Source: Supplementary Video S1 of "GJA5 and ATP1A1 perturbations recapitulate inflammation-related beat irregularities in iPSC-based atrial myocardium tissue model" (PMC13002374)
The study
The authors build small 3D heart-muscle tissues from human induced pluripotent stem cells, combining atrial-like cardiomyocytes, cardiac fibroblasts and, in some conditions, macrophages (unactivated, or activated to the pro-inflammatory M1 type with LPS and IFN-γ). They study how inflammation affects the function of the tissue.

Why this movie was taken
It is an example of the recordings used to measure tissue movement with MUSCLEMOTION software. It is brightfield, with no fluorescent marker; the colour carries no label information. It is a single panel showing one tissue formed around two silicone pillars in a moulded device. The methods give 100 frames per second, 37 °C and 5% CO2, with analysis about one day after activation. Many frames in this file are repeats, so the playback timing is uncertain. No clock or scale bar is printed. The cell line, and whether macrophages are present or activated, are not stated for this file.

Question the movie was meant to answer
Does the tissue move between the pillars, and what are the size and timing of any movement?

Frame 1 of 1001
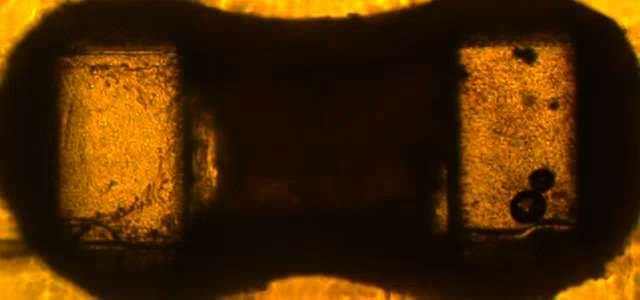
The tissue is a miniature strip of human heart muscle that has compacted around two flexible silicone pillars, which serve as its anchors and its mechanical load. Atrial-like cardiomyocytes supply the beat: in such cells an action potential admits calcium, the sarcoplasmic reticulum releases more, and myosin pulls on actin until calcium is pumped away again. Gap junctions normally spread excitation so that the cells shorten together, drawing the pillars inward; the bent pillars and stretched matrix then help restore length. Fibroblasts remodel and tighten the matrix that transmits this force. Macrophages, if present here, could alter rhythm or force through cytokines, but this file does not say whether they are included.

The tissue is already well consolidated. It blocks nearly all transmitted light, encloses both clear pillars, and narrows to a concave waist between them, the shape expected when cells under sustained tension pull in their free edges. That reports slow compaction, not beating. A single frame cannot show whether the muscle is relaxed or mid-contraction, so this one serves as the position reference. With the interior too dark to reveal individual cells, the pillar edges and tissue outline will be the best evidence of shortening, and the specks over the pillar useful landmarks.

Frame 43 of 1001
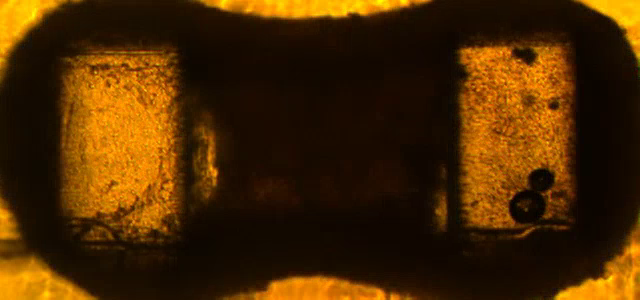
The muscle strip completes one contraction and almost fully relaxes, which explains why the two end frames look so alike. Both pillars move toward each other, more than halfway by frame 8 and farthest inward around frame 17, then drift back out, with only about a twentieth of the shortening left at frame 43. Opposite movement rules out stage drift and points to force generated in the tissue between them. The distance between the pillars shortens by about 3%, while both free edges of the waist bulge outward, widening it by about 2.5%. That is what muscle of nearly constant volume should do: it thickens as it shortens. Frame 1, previously ambiguous, was therefore close to the relaxed state.

The inward pull is quicker than the return. That fits calcium rapidly recruiting myosin after a synchronous excitation, followed by slower calcium removal and cross-bridge detachment as the bent pillars recoil; neither calcium nor voltage is seen here. Repeated frames prevent a trustworthy duration, and one cycle cannot establish rhythm or show whether the beat was spontaneous.

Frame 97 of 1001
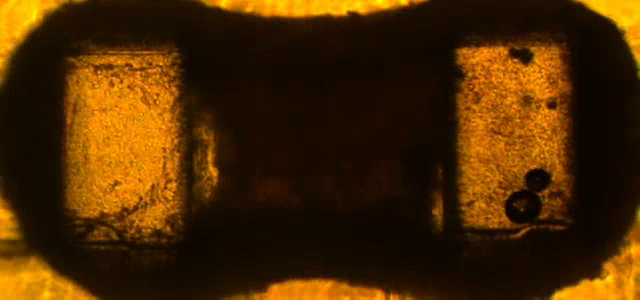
The muscle rests between beats and then contracts a second time. The last few percent of the first relaxation fade away soon after frame 43, and from then until frame 88 both pillars hold the same outward position. By frame 97 both have moved inward again, shortening the gap between them by roughly 2 to 3%, about four-fifths of the full beat, and the pull is still building. The tissue is therefore beating repeatedly, and it starts each of these two beats from about the same resting length.

During the pause the cells have probably returned calcium to the sarcoplasmic reticulum and exported the rest, leaving passive tension balanced against the pillars. A new action potential then probably reloads myosin with calcium-activated actin sites across the strip. Atrial-like engineered heart tissues can beat spontaneously (PMC6294072), but pacing would look the same here.

The two onsets lie about 87 to 88 file frames apart. One interval cannot establish regularity, and repeated frames leave the real time uncertain.

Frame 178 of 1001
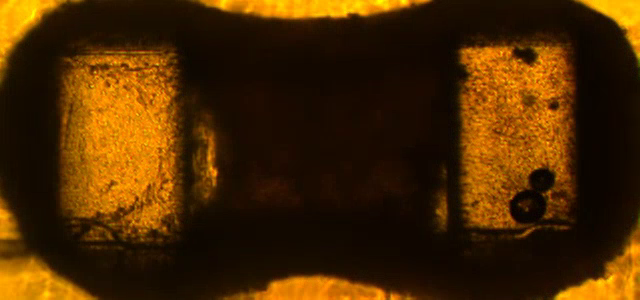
The muscle finishes its second contraction and then rests. The strip goes on shortening after frame 97, reaches its peak at about frame 105 and has already begun to lengthen by frame 111, so the top of the beat is a rounded maximum, not a long hold. By frame 124 both pillars have moved most of the way back out, and by frame 137 they have settled. The gap regains roughly 3% of its length, and the waist, which had widened by about 2.5%, narrows again with it.

The rounded top probably marks the moment when cross-bridge attachment and detachment balance as calcium begins to fall. The outward movement then follows as SERCA and the sodium-calcium exchanger remove calcium and the bent pillars re-extend the tissue, though none of this is measured here.

From frame 137 to 178 the pillars stay still, without an extra beat or a creeping rise in resting tension. The quiet phase again outlasts the contraction in file frames. A third onset is needed to test regularity.

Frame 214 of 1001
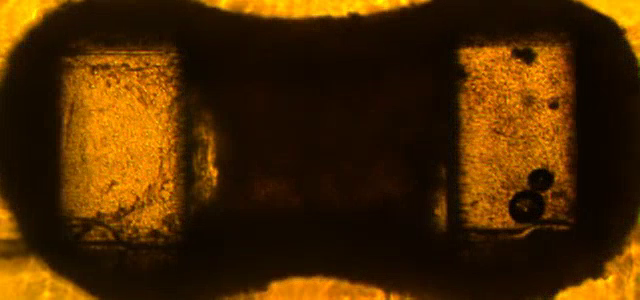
The muscle contracts a third time and has almost fully relaxed by frame 214, so the beat now looks regular. Both pillars start inward at about frame 178, some 87 frames after the second onset, matching the first interval. The gap again shortens by about 3%, so force is also similar from beat to beat, as expected if each excitation recruits much the same muscle and releases similar calcium.

By frame 184 the pull has covered about four-fifths of its distance; the strip is shortest near frame 191 and has begun to lengthen by frame 196. A quarter of the shortening is lost by frame 202 and most by frame 208, and then the return slows, leaving about a tenth at frame 214. The return is thus not uniform: it starts gently, runs fastest in the middle as cross-bridges detach and the pillars recoil, and ends in a tail that late calcium removal and viscous matrix probably produce.

Such regularity fits either a stable spontaneous pacemaker or external pacing. Repeated frames still prevent a reliable rate.

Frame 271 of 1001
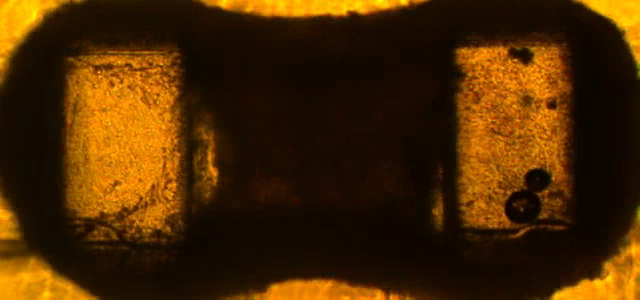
The muscle completes its rest and starts a fourth contraction. From about frame 223 to frame 261 both pillars hold their outward position, so the slight shortening left at frame 214 was soon gone. By frame 271 both have moved inward together, narrowing the gap by about 2 to 3%. The strip is about four-fifths of the way to its peak and still shortening.

The onset lies near frame 264, about 87 frames after the third. With the two earlier intervals also near 87, the rhythm remains regular, with no extra or missed beat. The steady resting position argues against tension building up between beats, so calcium is probably cleared well enough for cross-bridges to release before each new excitation.

Similar force each time suggests that the calcium stores refill during the rest. Regularity alone does not distinguish pacing from spontaneous firing, nor show whether macrophages are present.

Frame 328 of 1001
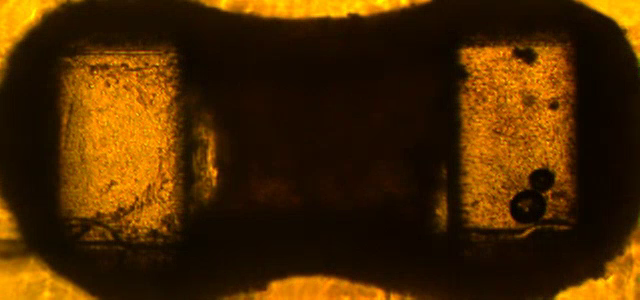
The muscle completes its fourth contraction and settles into another rest. The pillars come closer still after frame 271 and are nearest around frame 279; by frame 290 the strip has already regained over a third of its lost length, by frame 299 most of it, and from frame 309 to 328 it is nearly still. The gap regains about 3% of its length, as in earlier beats.

The strip thus repeats the same sequence: a quick pull, a rounded peak, then a longer release. Onset to nine-tenths relaxed spans about 37 file frames, matching beats two and three. So not only rhythm and size but also contraction length appear stable, probably because action potential and calcium release and removal vary little between beats. Both pillars release together, consistent with well-coordinated relaxation along the strip.

No extra beat interrupts the rest. If the interval near 87 frames holds, the next onset should fall around frame 351.

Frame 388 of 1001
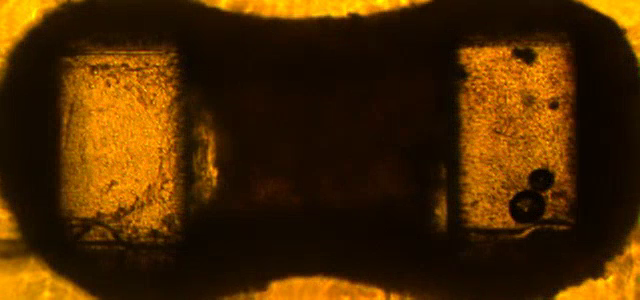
The muscle contracts a fifth time on schedule and has almost fully relaxed by frame 388. Both pillars rest through frame 348 and are drawn together by frame 358, inside the window predicted from the earlier rhythm. The gap again narrows by about 2 to 3% and stays short through frame 368, so neither force nor timing shows a clear drift over five beats.

Release is caught partway at frame 378: both pillars have moved about halfway out, then reach nearly their resting positions by frame 388, perhaps with a trace of shortening left. Their matched return supports coordinated relaxation along the strip. Falling calcium is probably letting cross-bridges detach while the bent pillars stretch the tissue back out.

Onset to near-complete release again takes roughly 30 to 40 file frames, consistent with the earlier beats. The steady cycle still fits either pacing or a stable spontaneous pacemaker, and repeated frames leave the true rate unknown.

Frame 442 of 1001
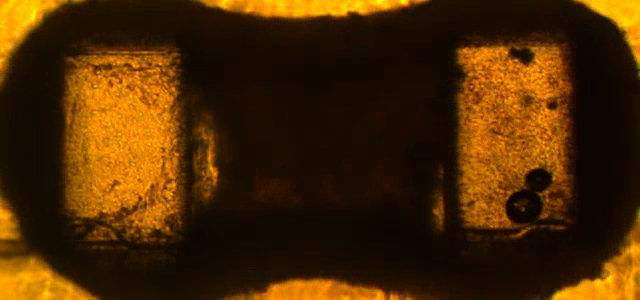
The muscle spends nearly the whole interval at rest, then begins a sixth contraction. The trace of shortening at frame 388, under a tenth of the beat, fades over the next ten frames or so, and both pillars then hold the same outward position to frame 433. By frame 442 both have moved inward together, narrowing the gap by roughly 2%, still short of peak.

This onset, between frames 433 and 442, keeps the rhythm: measured from the first beat, five intervals average between 86 and 87 file frames. The first two are about 87 and the latest about 86, a very slight quickening. The still rest, without extra beats or rising tension, gives no hint of early afterbeats or poor calcium clearance, although smaller, non-propagating calcium releases would be invisible here. Each excitation probably finds the muscle fully recovered. Such steadiness would suit pacing, but a stable intrinsic pacemaker remains possible.

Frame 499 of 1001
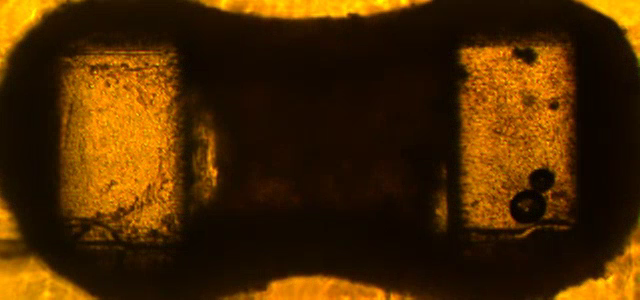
The muscle finishes its sixth contraction and returns to the same resting length. Both pillars come closer after frame 442, are nearest at about frames 449 to 451, have given back nearly a third of the shortening by frame 461, are most of the way out at frame 471 and have settled by frame 480. The gap regains about 3%, as before, and onset to near-complete release again spans roughly 37 file frames.

The release starts gently and runs fastest about fifteen frames after the peak. This probably means calcium must fall some way before enough cross-bridges detach for the bent pillars to stretch the tissue back out. Six similar beats show no sign of fatigue or incomplete relaxation, so each cycle probably returns as much calcium to the stores as it releases.

From frame 480 to 499 the tissue stays still, with no afterbeat. If the rhythm holds, the seventh onset should fall around frames 520 to 530.

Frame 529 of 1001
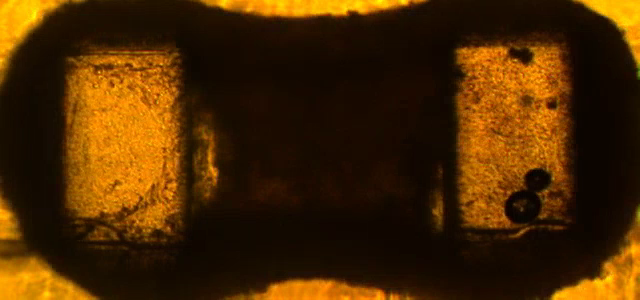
The muscle rests, then fires its seventh contraction within the predicted window. Both pillars hold still through frame 519, have just started inward by frame 524 and are clearly closer together by frame 529, with the gap narrowed by roughly 2 to 3%, still short of peak. The strip leaves rest at about frame 522 and reaches four-fifths of its usual shortening about seven file frames later.

The pull is steepest within the first two to four frames and then slows toward the peak. An abrupt start of this kind fits calcium recruiting myosin across most of the strip almost at once, with the bent pillars and stiffening tissue opposing further shortening. The two pillars begin moving within the same two-frame step, so excitation probably reaches both ends nearly together, although conduction delays shorter than that step would be missed.

Six intervals now average about 86 to 87 file frames, so the rhythm remains steady, without an early beat, and the resting length is unchanged. Pacing and intrinsic firing remain indistinguishable.

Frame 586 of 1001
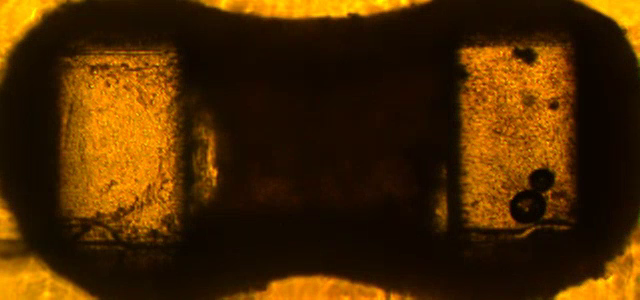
The muscle completes its seventh contraction and is back at its resting length. The pillars come closer after frame 529 and are nearest at about frames 537 to 539; over a third of the shortening is released by frame 548, most by frame 557, and the strip has settled by frame 567. The gap regains roughly 3%, and onset to near-complete release again takes about 37 file frames.

The pillars move by similar amounts in opposite directions. A strip under tension pulls about equally on both anchors, so this suggests that they have similar stiffness; it does not show that every region of muscle contracts equally. The parting by frame 548 probably shows cross-bridge detachment outpacing attachment as calcium falls, letting the bent pillars re-extend the strip.

From frame 567 to 586 neither pillar moves, with no afterbeat or residual shortening. If the rhythm holds, the eighth onset should fall around frames 605 to 612.

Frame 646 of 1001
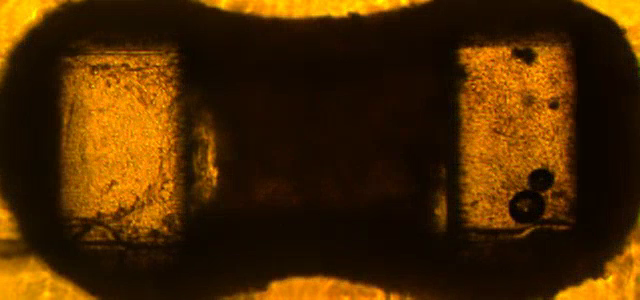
The muscle contracts an eighth time and is almost fully relaxed again by frame 646. Both pillars rest through frame 606, are over four-fifths of the way to peak shortening at frame 616, nearest at about frame 623 and only just past that at frame 626, with the gap narrowed by roughly 3%. This onset falls at about frame 609, in line with the prediction. Seven intervals still average about 86 to 87 file frames.

Release is caught about halfway at frame 636, with the two pillars closely matched. At this point probably enough calcium has been cleared for cross-bridges to detach faster than they form, letting the bent pillars lengthen the strip. About a tenth of the shortening remains at frame 646, as at the same stage of the fifth beat, so a slow tail is part of each relaxation.

Unchanged size, duration and spacing argue against fatigue or loss of excitability during this recording. They do not reveal whether the cells are paced or whether macrophages are present.

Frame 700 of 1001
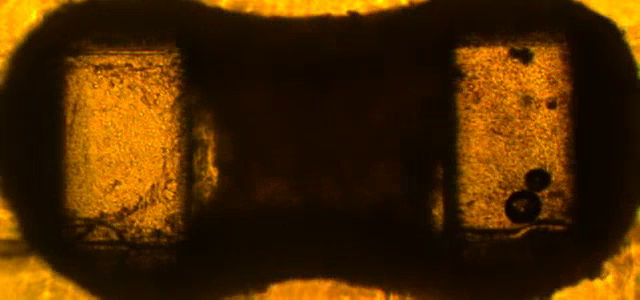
The muscle spends this interval at rest, then begins its ninth contraction. The slight shortening left at frame 646 is almost gone by frame 655, and both pillars hold still through frame 691. By frame 700 they have moved inward together, narrowing the gap by roughly 2%, still short of peak. The waist widens again as the strip shortens, as expected of muscle that keeps its volume.

This onset, between frames 691 and 700, brings the average over eight intervals to about 86 to 87 file frames. The first two intervals are near 87 and the later ones near 86, a quickening of only about 1.5% that could reflect either the pacemaker or the file's timing. The long, still rest probably gives sodium and calcium channels time to recover and the sarcoplasmic reticulum time to refill, which would let each excitation find the strip equally ready. No weaker or early beat appears that would suggest incomplete recovery, though pacing would also enforce this spacing. If the cycle repeats, main release should fall around frames 718 to 730, with the tenth onset near frame 780.

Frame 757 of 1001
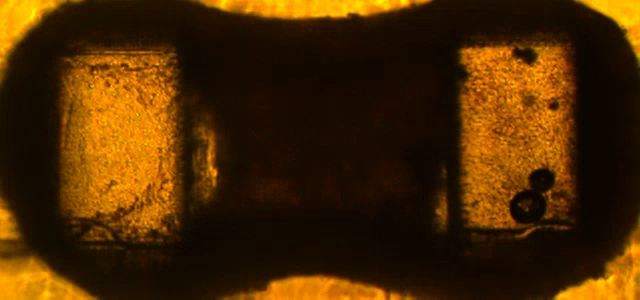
The muscle completes its ninth contraction and returns to its resting length, with the main release inside the predicted window. The strip is still pulling at frame 700: the pillars are nearest at about frame 709, have given back over a quarter of the shortening by frame 719, have moved most of the way out by frame 729 and are almost settled by frame 738. The gap regains about 3%, and onset to near-complete release again takes roughly 37 file frames.

The middle of the lengthening is brisk, with over half falling between frames 719 and 729, yet the whole release takes more than twice as long as the pull. The brisk middle probably reflects cross-bridges detaching readily as calcium falls while the bent pillars recoil; the slower ends could come from calcium removal or from drag in the fibroblast-remodelled matrix, though calcium and stiffness are not measured here.

From frame 738 to 757 the strip stays still, with no afterbeat. The tenth onset is still expected near frame 780.

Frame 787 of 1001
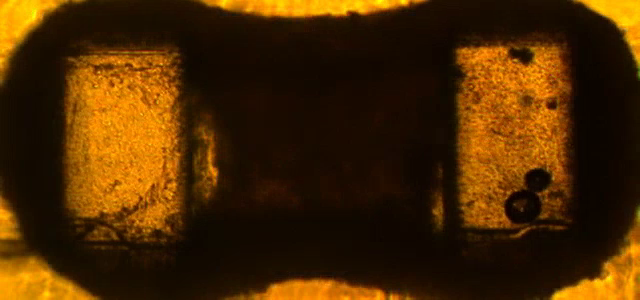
The muscle rests, then fires its tenth contraction on schedule. Both pillars hold still until about frame 781, and by frame 787 each has moved inward by a similar amount, narrowing the gap by roughly 2 to 3%. About four-fifths of the usual shortening therefore develops within six file frames, although repeated frames prevent conversion to a real contraction speed.

So abrupt a pull, with no creeping tension beforehand, is what near-synchronous excitation should give: gap junctions probably carry the action potential along the strip quickly, so calcium release recruits myosin almost everywhere before the first cells begin to relax. Slow or patchy conduction would be expected to spread the rise over a longer time, but calcium and voltage are not seen here.

Nine intervals average about 86 file frames, with no early or missed beat. The strip is still shortening slightly.

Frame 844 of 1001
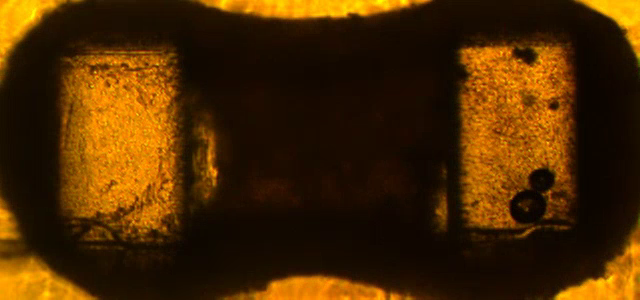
The muscle completes its tenth contraction and returns to its resting length. The last fifth of the pull is still to come at frame 787; the pillars are nearest at about frame 795, have given back over a third of the shortening by frame 806, are most of the way out by frame 815 and have settled by frame 825. The gap regains about 3%, and onset to near-complete release takes about 37 file frames.

Between one-tenth and nine-tenths of the movement, the pull takes about seven frames and the release about eighteen. Such asymmetry is expected if calcium release recruits myosin abruptly, while SERCA and the sodium-calcium exchanger remove calcium more gradually and cross-bridges must detach before pillar recoil can lengthen the strip. In rabbit heart muscle the early fall of force is not set directly by the calcium decline (PMC5723014), so the myofilaments themselves may pace this release.

From frame 825 to 844 the tissue stays still, without an afterbeat. The eleventh onset should fall around frame 867.

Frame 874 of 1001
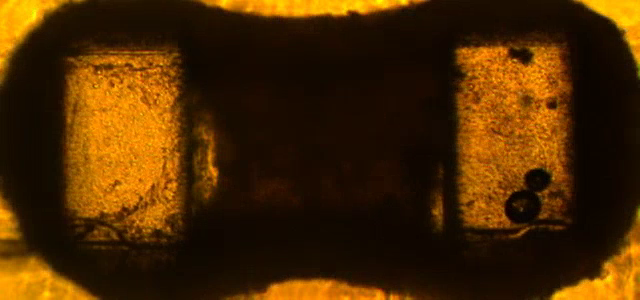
The muscle rests, then fires its eleventh contraction. Both pillars hold still through frame 864. By frame 869 both have moved inward together, covering about two-fifths of the usual shortening, and by frame 874 both are far drawn in, narrowing the gap by roughly 2 to 3%. The strip is still a little short of peak.

As in the seventh beat, the movement is abrupt from the start, with the fastest shortening within a few frames of onset. The two ends start within the same two-frame step, so no conduction delay along the strip can be resolved. This probably means that excitation reaches cells throughout the strip almost together and that calcium recruits myosin across it before any region relaxes; a delay shorter than the sampling step would not be seen.

This onset, at about frame 867, falls on the prediction. Ten intervals average about 86 file frames, so the rhythm remains steady, and the still rest again shows no early beat or rising tension.

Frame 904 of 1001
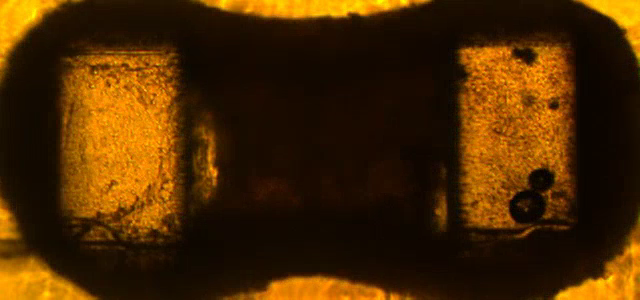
The muscle peaks in its eleventh contraction, then releases most of its shortening. Both pillars still move slightly inward after frame 874 and are nearest at about frame 881. By frame 889 both are parting and about a fifth of the shortening is gone; the parting speeds up through frames 894 to 899, and by frame 904 both are most of the way out, with the gap regaining about 3%. A little under a tenth of the shortening remains.

The lengthening spreads over many small steps between frames 884 and 904, and is slower throughout than the pull. Cross-bridges are probably detaching progressively as SERCA and the sodium-calcium exchanger lower calcium, while the bent pillars stretch the strip. Onset to near-complete release again takes roughly 37 file frames. If the rhythm holds, the twelfth onset should fall around frames 950 to 956.

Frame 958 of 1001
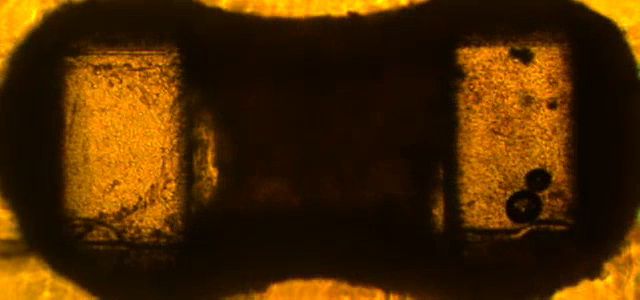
The muscle rests through most of this interval, then begins its twelfth contraction on schedule. The slight shortening left at frame 904 disappears over the next ten or so frames, and both pillars then hold the same position to frame 949. By frame 958 each pillar has moved inward by a similar amount, narrowing the gap by roughly 2%, still short of peak.

The onset, between frames 949 and 958, keeps the average over eleven intervals at about 86 file frames. Across the whole series, the strip starts from the same length and shows no early or missed beat, so calcium stores and membrane excitability probably recover fully in each rest. Pacing remains a good explanation for the spacing. Peak shortening usually comes about 14 frames after onset, so release should begin soon after frame 967, and a thirteenth onset would fall beyond the end of the file.

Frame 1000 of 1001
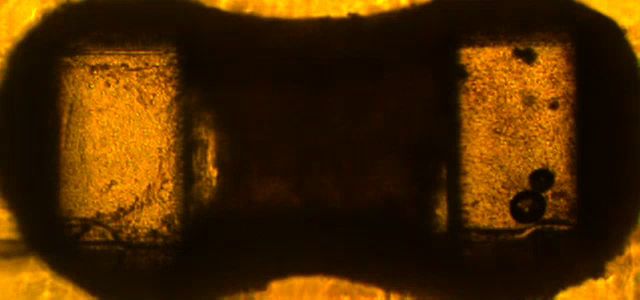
The muscle completes its twelfth contraction and relaxes, with release starting about when predicted. The pillars are still drawing together at frame 958, are nearest at about frame 967 and have begun to part by frame 972. By frame 979 both are close to halfway out, by frame 986 over three-quarters, and they are near their resting positions from frame 993 to 1000. The gap regains about 3%, and no afterbeat follows before the file ends.

The rounded peak and graded release again fit calcium being cleared progressively while the bent pillars re-extend the strip, though calcium is not measured.

Over twelve beats the tissue shortens by about 3%, and its waist widens by about 2.5%, every 86 to 87 file frames, without visible fatigue, missed beats or rising resting tension. The movie therefore shows coordinated, regular movement, but not its true rate, whether pacing drives it, or any influence of macrophages.

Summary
The tissue is a compacted strip of human iPSC-derived atrial-like heart muscle, anchored around two flexible pillars that load it and re-extend it. Known physiology supplies the mechanism, which is not measured here: an action potential raises calcium, myosin pulls on actin, gap junctions synchronise the cells, and calcium removal lets the bent pillars stretch the strip back out.

The movie shows twelve contractions. The first begins at about frame 4, and the last begins between frames 949 and 958 and is nearly relaxed by frame 993. Beats recur every 86 to 87 file frames. Each pull takes about seven frames from one-tenth to nine-tenths of its distance, rounds over a peak about 14 frames after onset, then releases over about 18 frames, so the strip is nine-tenths relaxed about 37 frames after onset and a small tail fades over the next ten to fifteen. The muscle then rests without a visible afterbeat. The kymograph, taken at the tissue's outer edge beside one pillar, shows twelve evenly spaced displacements of similar height, each with an abrupt start and sloping end. Resting length is the same at frames 1 and 1000.

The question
The movie answers clearly that the tissue moves, and only partly how large and how fast. Both pillars move inward together, so the muscle generates the movement rather than stage drift. The gap between them narrows by about 3% per beat (2.7 to 3.2%, depending on the landmark followed): compare rest at frames 1 and 1000 with contraction at frames 17, 279 and 795. Beat size varies by only a few percent. Absolute displacement and force remain unknown without a scale bar and pillar stiffness. Relative timing is clear: regular spacing, quick pull (rest at frame 781, four-fifths contracted at 787) and slower release (frames 884 to 904). Movement advances smoothly at every second file frame, so repeated frames do not visibly distort the shape of the beat, but they prevent conversion to seconds. At a true 100 file frames per second the rate would be about 70 per minute. The file cannot show pacing or macrophage effects.

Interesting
First, the waist widens by about 2.5% at every contraction (frame 17 against frame 1), closely in step with shortening. Muscle conserving its volume should thicken as it shortens, so this probably shows real transverse strain, although straightening of the concave free edges as the pillars approach could contribute. I am confident of the widening, less of its cause. Imaging the depth of the strip would show whether volume is conserved.

Second, a graded release follows an abrupt pull. I am confident of the asymmetry, less of its cause: calcium clearance, cross-bridge detachment or matrix viscosity. In rabbit trabeculae the early fall of force is not set directly by calcium decline (PMC5723014). Simultaneous calcium imaging and force recording could separate the causes, with partial SERCA inhibition, myosin inhibition and passive stretch tests.

Third, both pillars start each beat within the same two-frame step, so the movie gives no sign of which end is excited first. The interval also shortens very slightly, from about 87 frames at first to a steady 86. A fixed pacer should not drift, and atrial-like engineered tissues can beat spontaneously (PMC6294072), but a timing fault in the file could do the same. Confidence is low. Voltage mapping at high speed and a recording with its own clock would test both points.

